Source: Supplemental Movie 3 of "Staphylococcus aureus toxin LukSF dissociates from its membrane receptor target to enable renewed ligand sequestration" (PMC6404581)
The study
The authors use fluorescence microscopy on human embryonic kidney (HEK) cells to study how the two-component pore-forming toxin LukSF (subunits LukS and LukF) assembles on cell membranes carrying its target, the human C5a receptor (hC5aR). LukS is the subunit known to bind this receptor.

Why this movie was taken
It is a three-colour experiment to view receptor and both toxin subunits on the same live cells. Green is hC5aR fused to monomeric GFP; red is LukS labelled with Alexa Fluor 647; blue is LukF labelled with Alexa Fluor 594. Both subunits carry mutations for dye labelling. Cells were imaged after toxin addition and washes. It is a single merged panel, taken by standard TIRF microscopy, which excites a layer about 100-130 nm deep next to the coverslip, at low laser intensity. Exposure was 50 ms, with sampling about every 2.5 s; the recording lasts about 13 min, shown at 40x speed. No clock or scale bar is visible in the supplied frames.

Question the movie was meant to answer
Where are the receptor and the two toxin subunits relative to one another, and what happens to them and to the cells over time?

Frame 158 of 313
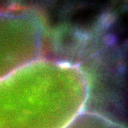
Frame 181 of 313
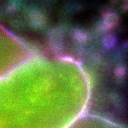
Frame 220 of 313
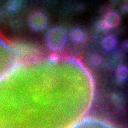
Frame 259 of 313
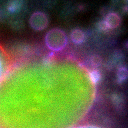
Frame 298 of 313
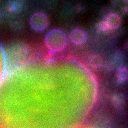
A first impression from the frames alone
Toxin stays on free membrane and vesicle rims while the receptor's outline there disappears. Early borders and fibres carry receptor, LukS and LukF together. From about frame 206 the central cell's free border and most vesicle rims show LukS and LukF with almost no receptor rim, while receptor signal stays strong beneath the cell body. LukS is known to bind hC5aR. Loss of receptor from toxin-rich membrane would suit a pore that no longer needs its receptor and frees it, but that is inference. Bleaching of surface mGFP against a refilled or protected pool, or quenching/FRET from mGFP to the toxin dyes, could give the same picture.

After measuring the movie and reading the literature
Receptor outline fades while toxin outline stays
In one toxin-treated cell that rounds up, and in five of six small vesicles beside it, both toxin labels still outline the membrane while the green receptor tag no longer does, but the cause was not tested and fading of the tag is part of it.

What could not be tested comes first. There is no toxin-free movie at this illumination, no acceptor bleaching, no LukF that fails to assemble and no second receptor tag. The cause of the change is therefore open.

The change itself is seen. On the one free border measured, the green rim stands 40 grey levels above the interior at the start, 8 at frames 181-200, and is below it from frame 201. Blue and red keep ridges. In five of six vesicles green is brighter at the centre and toxin at the rim; the sixth is unresolved. Contrast is rescaled frame by frame and red refreshes every 20 frames, but a linear stretch cannot turn a ridge into a step.

Part of this is fading. Late frames show green about 2.6 times brighter per unit of light, and the body that seems to stay strong drops from 701 to 443. Before frame 180 the green-to-blue slope falls at all four sites, by 3.2-fold on the neighbour and 7.6-fold on the free border, partly because blue rises. In movies with LukS alone and with LukF, the green-to-red slope halves equally.

Several measurements go against simple fading. At frames 201-240 one neighbour edge keeps a rim with 2.5 to 4.3 times the slope of the free border. In movies 1 and 2 the border does not lose green faster than the body, and the green structure falls only by a third and an eighth. I prefer fading plus rounding, with interior light covering the remaining rim, but only at about 0.5. A height or focus change limited to this cell, quenching, receptor uptake and a tag cut loose into the lumen remain. For the last, three of four vesicles fit a filled ball and one fits a shell.

Release of the receptor from the pore, the first reader's reading, does not by itself predict a lost rim, because the freed receptor would stay in the same membrane. That is inference. The source paper's title claim is such release, from FRET, colocalisation and antibody data, but it uses this movie for co-localisation up to lysis. Its Fig. 2B already shows vesicles with faint receptor rims and clear LukS rims. By eye, the LukS and LukF panels of Fig. 2C look swapped against the movie's colours. What is left as new is one border in one field behaving differently from its neighbour.

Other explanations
A. Receptor released from finished pores (first reader; also the paper's thesis). For: paper's FRET, colocalisation and antibody data. Against: a freed seven-pass receptor stays in the same membrane, so dissociation alone should not erase a rim at this resolution (inference); the green/toxin slope also halves with LukS alone. About 0.07 as cause of rim loss.
B. Removal from the free membrane by endocytosis or sorting. For: PVL and C5aR1 are internalised in phagocytes; the free border loses more than the neighbour. Against: both toxin labels stay on the rim; by eye no new green foci appear. About 0.1.
C. mGFP cut from the receptor tail and left in the lumen. For: filled-ball model beats a blurred toxin shell in 3 of 4 vesicles (R2 0.98/0.95/0.90 versus 0.78/0.70/0.82). Against: v4 is the reverse (0.85 versus 0.97); autofluorescence looks alike; the ball model had more free parameters than the shell. About 0.08.
D. Donor quenching/FRET. For: both dyes persist on the rim and blue rises there. Against: the neighbour rim carries both dyes and keeps green; tag and toxin cap lie on opposite membrane faces (inference). Acceptor bleaching not available. About 0.1.
E. Focus or chromatic offset. For: late free-edge green is broad (80-20 width 6.5-7.3 px). Against: neighbour green rim sharp (FWHM 3.5-4.8 px, frames 182-220). A cell-specific height change is not excluded. About 0.15.
F. Pure display scaling: cannot turn a ridge into a step.

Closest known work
Nearest: PMC6404581 (opened; source). Same cells and labels; claims receptor-pore dissociation at foci/FRET scale, and Fig. 2B already shows weak receptor rims on vesicles. Left as new: only that in movie 3 one free border changes from green ridge to green step while a neighbour's does not. PMC5308273 (opened, passages): leucotoxins enter neutrophils with C5aR; here toxin stays on the rim. PMC12052211 (opened, passages): PVL and C5aR1 internalised in phagocytes before rupture; no receptor-poor vesicles in the passages read. PMC3931818, PMC6072879, PMC9865450 (not opened, search abstracts only): pore toxins and shed vesicles; leads, not tests.

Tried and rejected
First vesicle centring used wrong seeds; discarded and redone. Ridge tracking on contacts fails or leaves the frame after about frame 220; not used. Left-cell edge slopes are mixed (0.10-0.65 from frame 161): they neither confirm nor refute a second cell, so the border count stays at one. Neighbour edge: red-blue correlation drops to 0.42 at 221-240 and the edge then leaves the frame. Blue noise slopes fit less well (r 0.91-0.997), so corrected slopes are approximate. Red is largely predictable from green plus blue (R2 0.79-0.90), so bleed-through is possible; red alone is not relied on. My earlier draft called the pre-lysis fade uniform; it is not (3.2- to 7.6-fold).

